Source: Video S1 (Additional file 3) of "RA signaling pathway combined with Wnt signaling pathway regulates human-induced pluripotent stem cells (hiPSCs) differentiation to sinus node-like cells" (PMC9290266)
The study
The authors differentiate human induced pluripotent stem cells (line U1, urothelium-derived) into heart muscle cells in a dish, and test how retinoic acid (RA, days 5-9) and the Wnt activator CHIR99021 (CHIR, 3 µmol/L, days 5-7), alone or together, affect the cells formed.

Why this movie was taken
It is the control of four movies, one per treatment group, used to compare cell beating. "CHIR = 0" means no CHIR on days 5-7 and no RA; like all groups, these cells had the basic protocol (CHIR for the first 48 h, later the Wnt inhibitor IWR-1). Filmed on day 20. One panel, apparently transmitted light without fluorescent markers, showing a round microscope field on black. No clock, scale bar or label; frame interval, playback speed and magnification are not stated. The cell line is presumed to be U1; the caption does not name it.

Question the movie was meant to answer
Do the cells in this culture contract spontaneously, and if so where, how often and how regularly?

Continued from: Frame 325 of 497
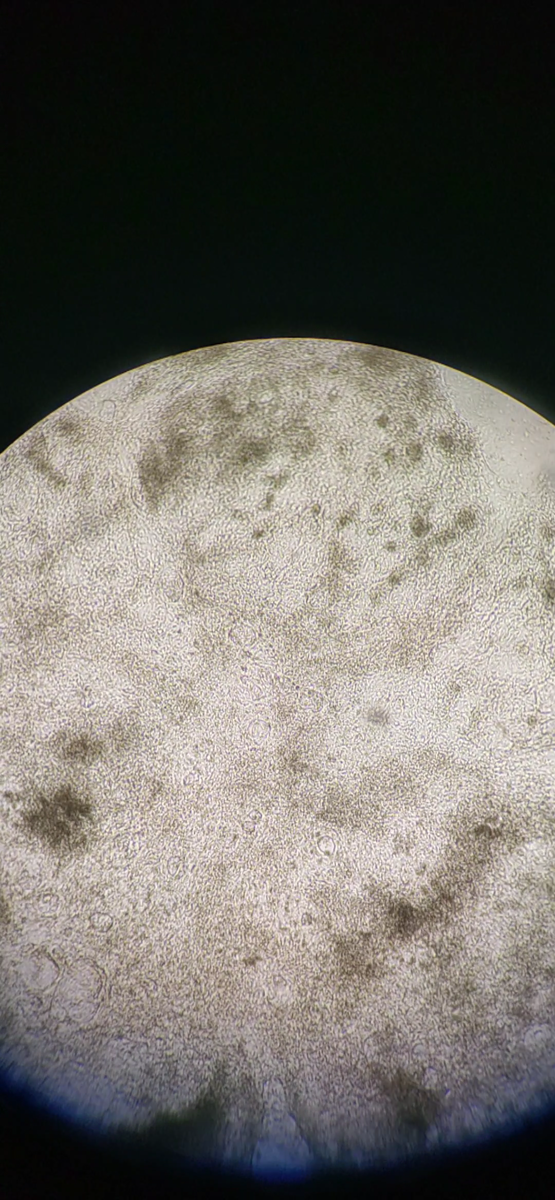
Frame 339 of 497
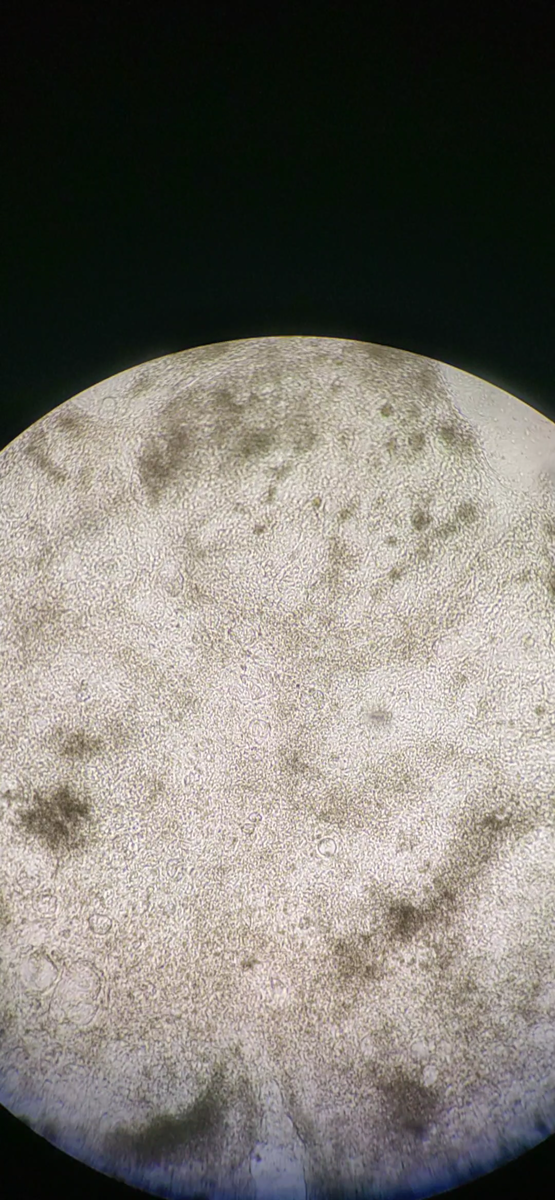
The contraction seen at frame 325 leaves the ridge and crosses the upper region in orderly steps. The ridge's outer tip springs out within about five frames, losing its bunched look, and is slightly overstretched by frame 331. The lower clumps of the upper region first move toward the ridge, until frame 329, and then swing away over the next three or four frames. The middle ones swing away at about 331-335, and those nearest the bare edge at 334-338. The paired blisters scarcely follow; their brightening is the retreating shadow.

All of this happens within about half a cycle, so it is a single beat. A delay that grows steadily with distance from the ridge, with each group first pulled back and then forward, is best explained by shortening that travels through the tissue. Slow calcium removal or viscoelastic lag in one region would not by itself give that order. In other iPSC-cardiomyocyte sheets, spontaneous excitation also starts in one region and spreads across the rest, though contraction need not follow it exactly (PMC7511828). Conduction here is probably slow compared with the beat, but speed cannot be given without a scale or time base.

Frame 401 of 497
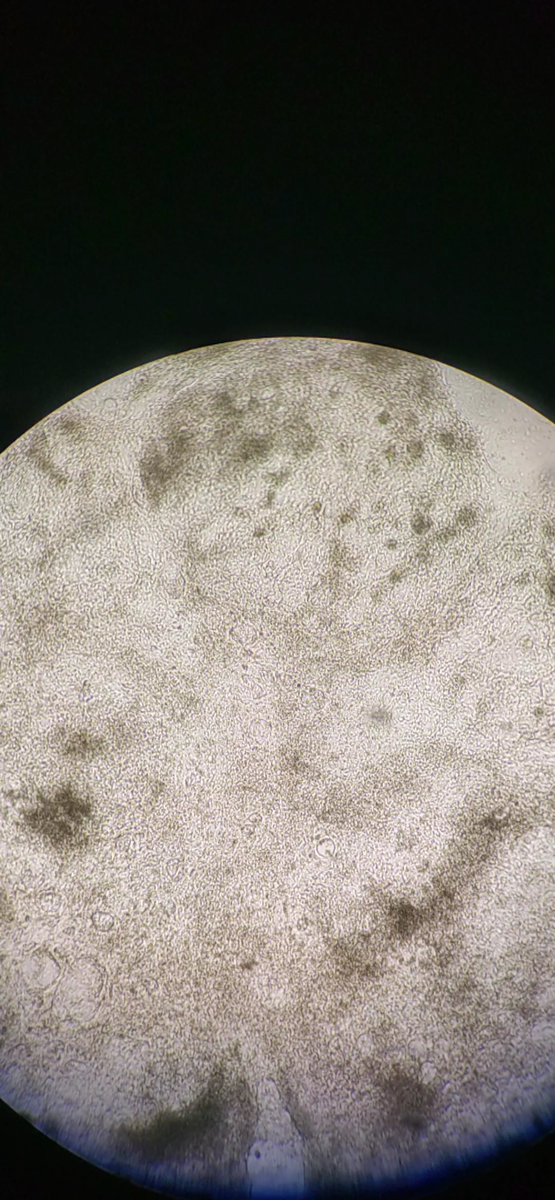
Two contractions cross the sheet and a third is entering it at the end. The ridge is pulled in fully at frames 353 and 381 and is near or slightly beyond its resting length by 391. These pulls are each 28 frames after the one before, so the long and short intervals have given way to nearly equal ones.

The lower sheet also behaves a little differently. Before the pull at 353, and again at frame 401, the small dark speck is drawn sideways toward the paired blisters more than in earlier beats, but it is not before the pull at 381. The contraction is therefore probably entering by a slightly different path in some beats. A shift in the leading pacemaker cells, or altered conduction near the cleft, could explain both this and the evened rhythm; neither can be tested from motion.

At frame 401 the upper clumps lie closer to the ridge than at 339, because at 339 they had been swept toward the bare edge and they have since settled back. The upper region is at rest while cells near the lower margin already shorten. The large dark clump barely moves.

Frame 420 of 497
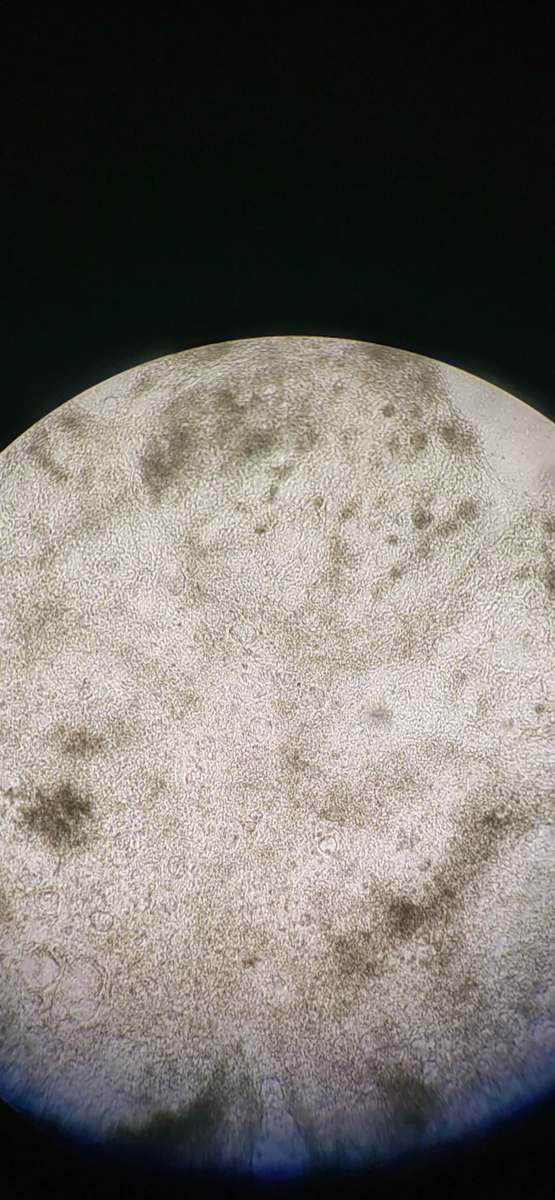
The contraction that was entering the lower sheet crosses the ridge and the upper region, reaching the bare edge by the end of the interval. The ridge's outer tip is drawn in furthest at frame 409, by the usual amount, then springs out and is slightly overstretched around frames 414-415 before settling. The release takes only a few frames, consistent with cross-bridge detachment as calcium falls, helped by the outward pull of cells shortening beyond the tip. The tip moves relative to the knot, so the slight jitter shared by the whole view does not explain it.

The pull comes 28 frames after the one at 381, the third successive interval of that length, so the rhythm is now steady.

The upper clumps follow after the ridge. At frame 411 they are drawn toward it, by 414 the lower ones have swung away while the highest are still pulled in, and by 420 the highest lie farthest from the ridge. That region therefore shortens later than the ridge, not before it. The large dark clump moves little; the darkening lower cells are only shaded.

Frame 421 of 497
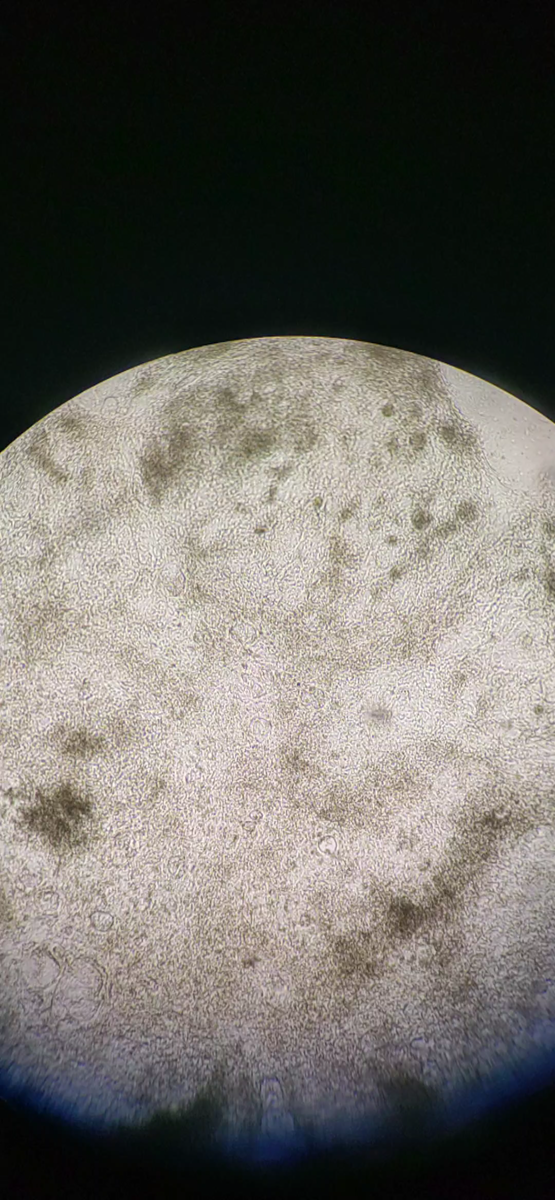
The ridge stays at rest across this single frame step, while the far end of the sheet is only just coming out of its contraction. The ridge's outer tip, its knot and the round-rimmed blister keep their spacing. The clumps of the upper region are still displaced toward the bare edge and at most begin to settle back. The advancing shadow darkens the lower cells without moving them.

This fits diastole in the ridge about twelve frames after its pull at 409: calcium is probably low again there and few cross-bridges are attached. Near the bare edge the same wave arrived later, so calcium is probably only now falling. The sheet as a whole is thus never fully in step.

One frame is too short to add to the rhythm. If the 28-frame spacing holds, the next inward pull of the ridge should be deepest near frame 437, and its absence would count against a steady source.

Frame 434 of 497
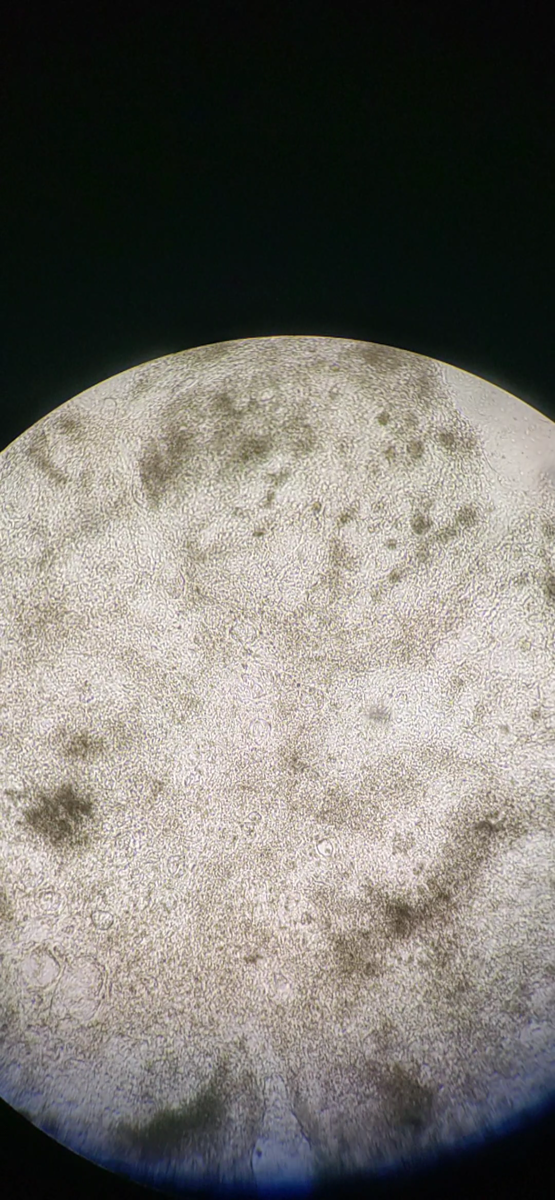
Another contraction enters at the lower margin and reaches the ridge by frame 434. The small dark speck below the ridge is drawn toward the lower margin, most at about frame 428, and the round-rimmed blister follows at 432. The ridge begins to shorten only at about frame 433, when its outer tip starts closing on the knot and becoming darker and more compact; at 434 it is about halfway through its pull. The onset is on time for the forecast peak near 437, so a steady source passes this test.

The clumps of the upper region end closer to the ridge than at 421, most clearly near the bare edge, but this is mainly the end of the previous beat: they settle back to rest by about frame 429 and then creep only slightly toward the ridge. They are being stretched by shortening tissue below rather than contracting with it.

The sequence of speck, blister and ridge fits excitation conducted from the lower margin, with calcium release and cross-bridge cycling following in each group. The dense lower patches are being uncovered by the retreating shadow.

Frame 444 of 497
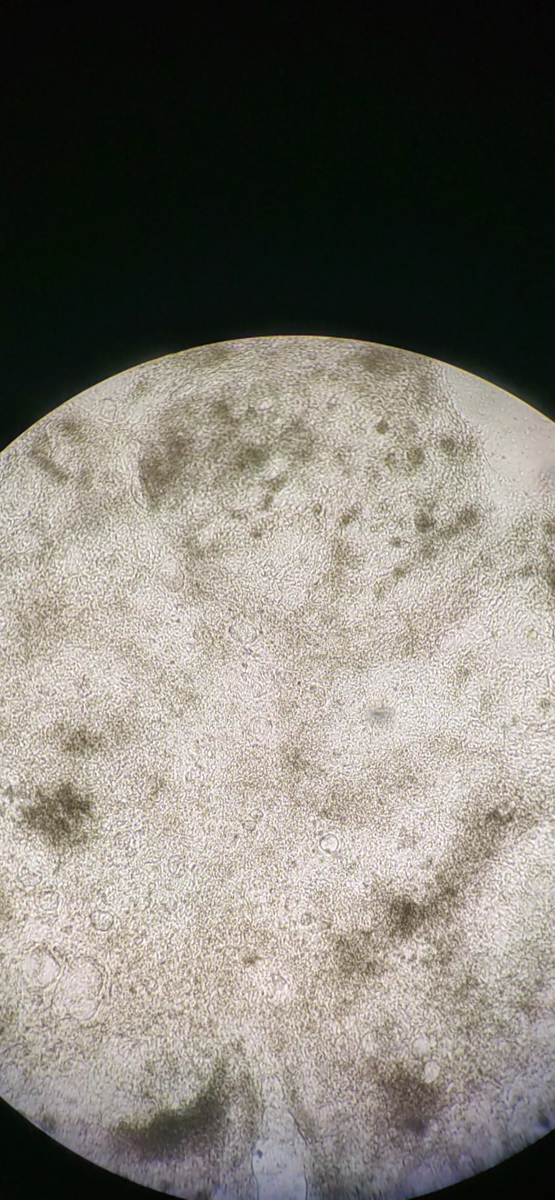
The contraction crosses the ridge and enters the upper region. The ridge is shortest at frame 436, 27-28 frames after its previous pull and within a frame of the forecast. Its tip springs outward to about resting length by 439 and is slightly overstretched by 442. Meanwhile the upper region's clumps are drawn toward the ridge; the lower ones reverse at about frame 440, the middle ones at 441, and at 444 the highest are still displaced toward the ridge. The upper region is therefore being squeezed together after the ridge has let go.

This orderly lag, the same as in earlier beats, fits later activation of cells farther along the path. Slower calcium removal or viscoelastic lag could add to the duration of tension, but would not explain why the lower and middle clumps overshoot their resting places in turn.

The knot also moves outward and the round-rimmed blister swings up as the contraction passes them, while the large dark clump moves only slightly. The ridge is one stretch of a conducting sheet rather than a separate beating unit.

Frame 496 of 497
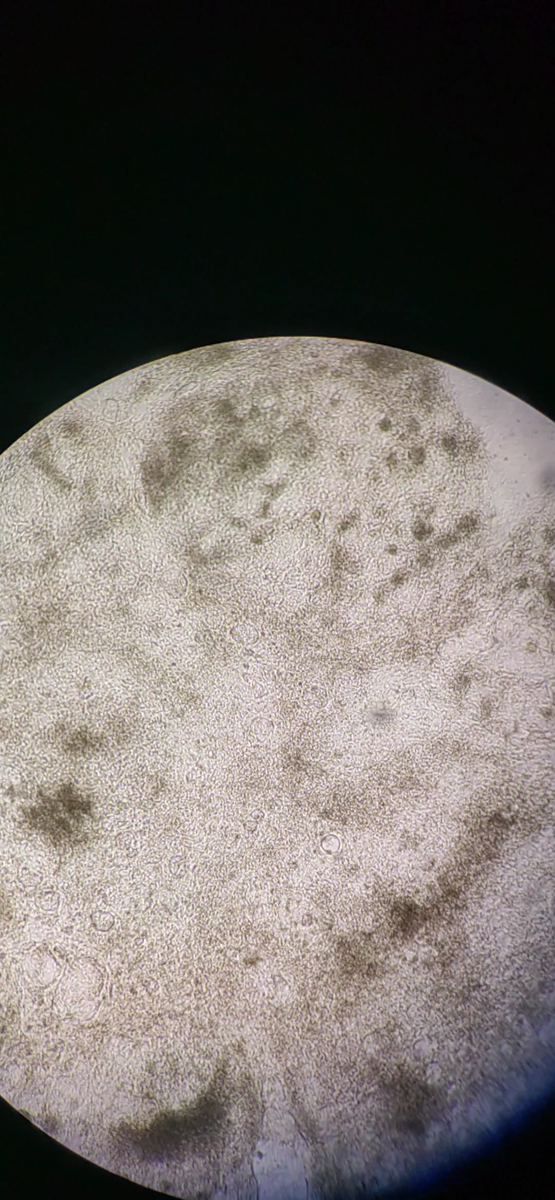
Two more contractions cross the sheet, and at frame 496 the second is passing into the upper region. The ridge is pulled in furthest at frames 464 and 491, each time by about 8%, and its tip is out and slightly overstretched by 470 and again by 496. These pulls are 28 and 27 frames after the ones before; with those at 353, 381, 409 and 436 they give nearly equal intervals, so one source is probably driving a steady rhythm at this stage. Beats per minute remain unknown.

Compared with 444, the upper region's lower clumps are nearer the ridge and its highest clumps slightly farther away. The difference is one of phase: 444 was eight frames after a ridge pull and 496 is only five, so the shortening zone has not advanced as far. The upper clumps are still being drawn toward the ridge and are about to turn.

Before the pull at 464 the small dark speck below the ridge is again drawn sideways toward the paired blisters, as before 353 and 409 but not before 381 or 436. Every second beat may be entering the lower sheet by a slightly different path.

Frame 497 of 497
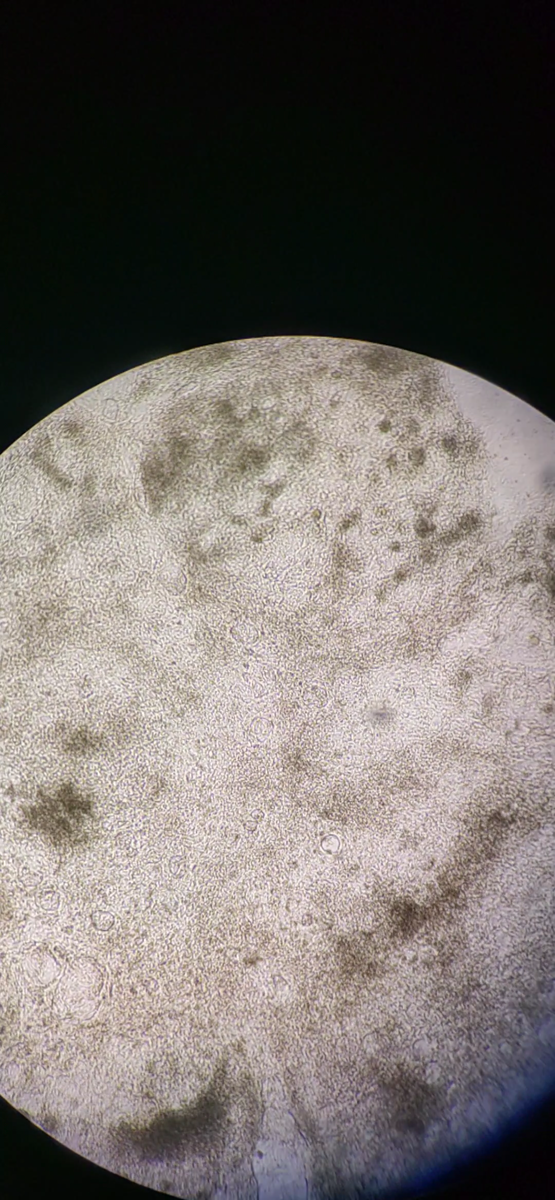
The contraction has left the ridge and is moving through the upper region as the movie ends. In this single step the upper region's lower clumps swing away from the ridge and the middle ones begin to, while the highest, toward the bare edge, still come very slightly toward it. The ridge stays slightly overstretched, and the round-rimmed blister and bare dish hold nearly still, ruling out drift.

This comes six frames after the ridge's pull at 491, the same place in the sequence as after earlier pulls. The constant lag fits cardiomyocytes activated late by conduction better than an unrelated pacemaker, which would drift in phase. Elastic recoil contributes but does not account for the order.

The control culture therefore beats spontaneously as a contraction that enters beside the cleft at the lower margin, passes the ridge, and ends at the bare edge. The ridge was pulled at intervals alternating near 30 and 24 frames at first and near 28 later, with little motion at the large dark clump and none measurable at the paired blisters.

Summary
This human iPSC-derived sheet (presumably line U1) contracts without visible stimulation, as a travelling wave of shortening. Each wave enters beside the bare cleft at the lower margin, draws the small dark speck and round-rimmed blister toward it, passes the ridge, and then crosses the upper region to the bare edge. The ridge's outer tip is pulled in by about 8% of its distance from the knot, springs out within a few frames, is briefly overstretched, and settles. The upper clumps reverse in turn, about 4-14 frames after the ridge. Probably, pacemaker-like cardiomyocytes trigger excitation, gap junctions spread it, and calcium-driven cross-bridges shorten each group; relaxing cells are stretched by those still shortening, as suggested for other sheets on rigid plastic (PMC9299844). The movie shows only motion.

The ridge was already pulled at frame 1. Eighteen further pulls were deepest at frames 26, 56, 80, 110, 134, 164, 187, 217, 242, 271, 295, 325, 353, 381, 409, 436, 464 and 491. Their strength hardly changed, and the ridge returned to nearly the same shape, so beating did not visibly remodel it.

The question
The movie answers most of it. The culture clearly contracts spontaneously, over nearly the whole visible sheet. Motion is large at the ridge and in the upper region, slight at the large dark clump and not measurable at the paired blisters, though moving cells need not be contractile. Pulls average about 27 frames apart. The rhythm has a pattern: intervals alternate near 30 and 24 frames until about frame 325, then become nearly equal at 27-28. No beat is missed. The wave enters from the lower margin, but its true origin may lie outside the view. Beats per minute cannot be given without a time base.

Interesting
First, crossing the field takes roughly 25 frames, nearly a whole cycle, so one wave is leaving as the next enters. Conduction may simply be slow, or the wave may circulate through tissue outside the view and re-enter; circulating waves are known in rings of iPSC-derived cardiomyocytes (PMC7031392). I am confident of the wave, but the cause is a guess. Voltage or calcium imaging of the whole well would show a focal source or a circuit.

Second, the long-short alternation faded, and in the late beats every second wave seemed to enter the lower sheet by a slightly different path. I am confident of the intervals and less sure of the path. Competing pacemaker groups or incomplete recovery of conduction could be responsible; pacing at fixed intervals during voltage imaging would test this.

Third, the paired blisters stay still and the large dark clump moves little, although cells close to the clump shorten with each wave. These sites may be non-cardiac, poorly coupled or firmly anchored. Staining for cardiac troponin T, connexin 43 and focal adhesions, with calcium imaging, would show whether they are excited without moving.

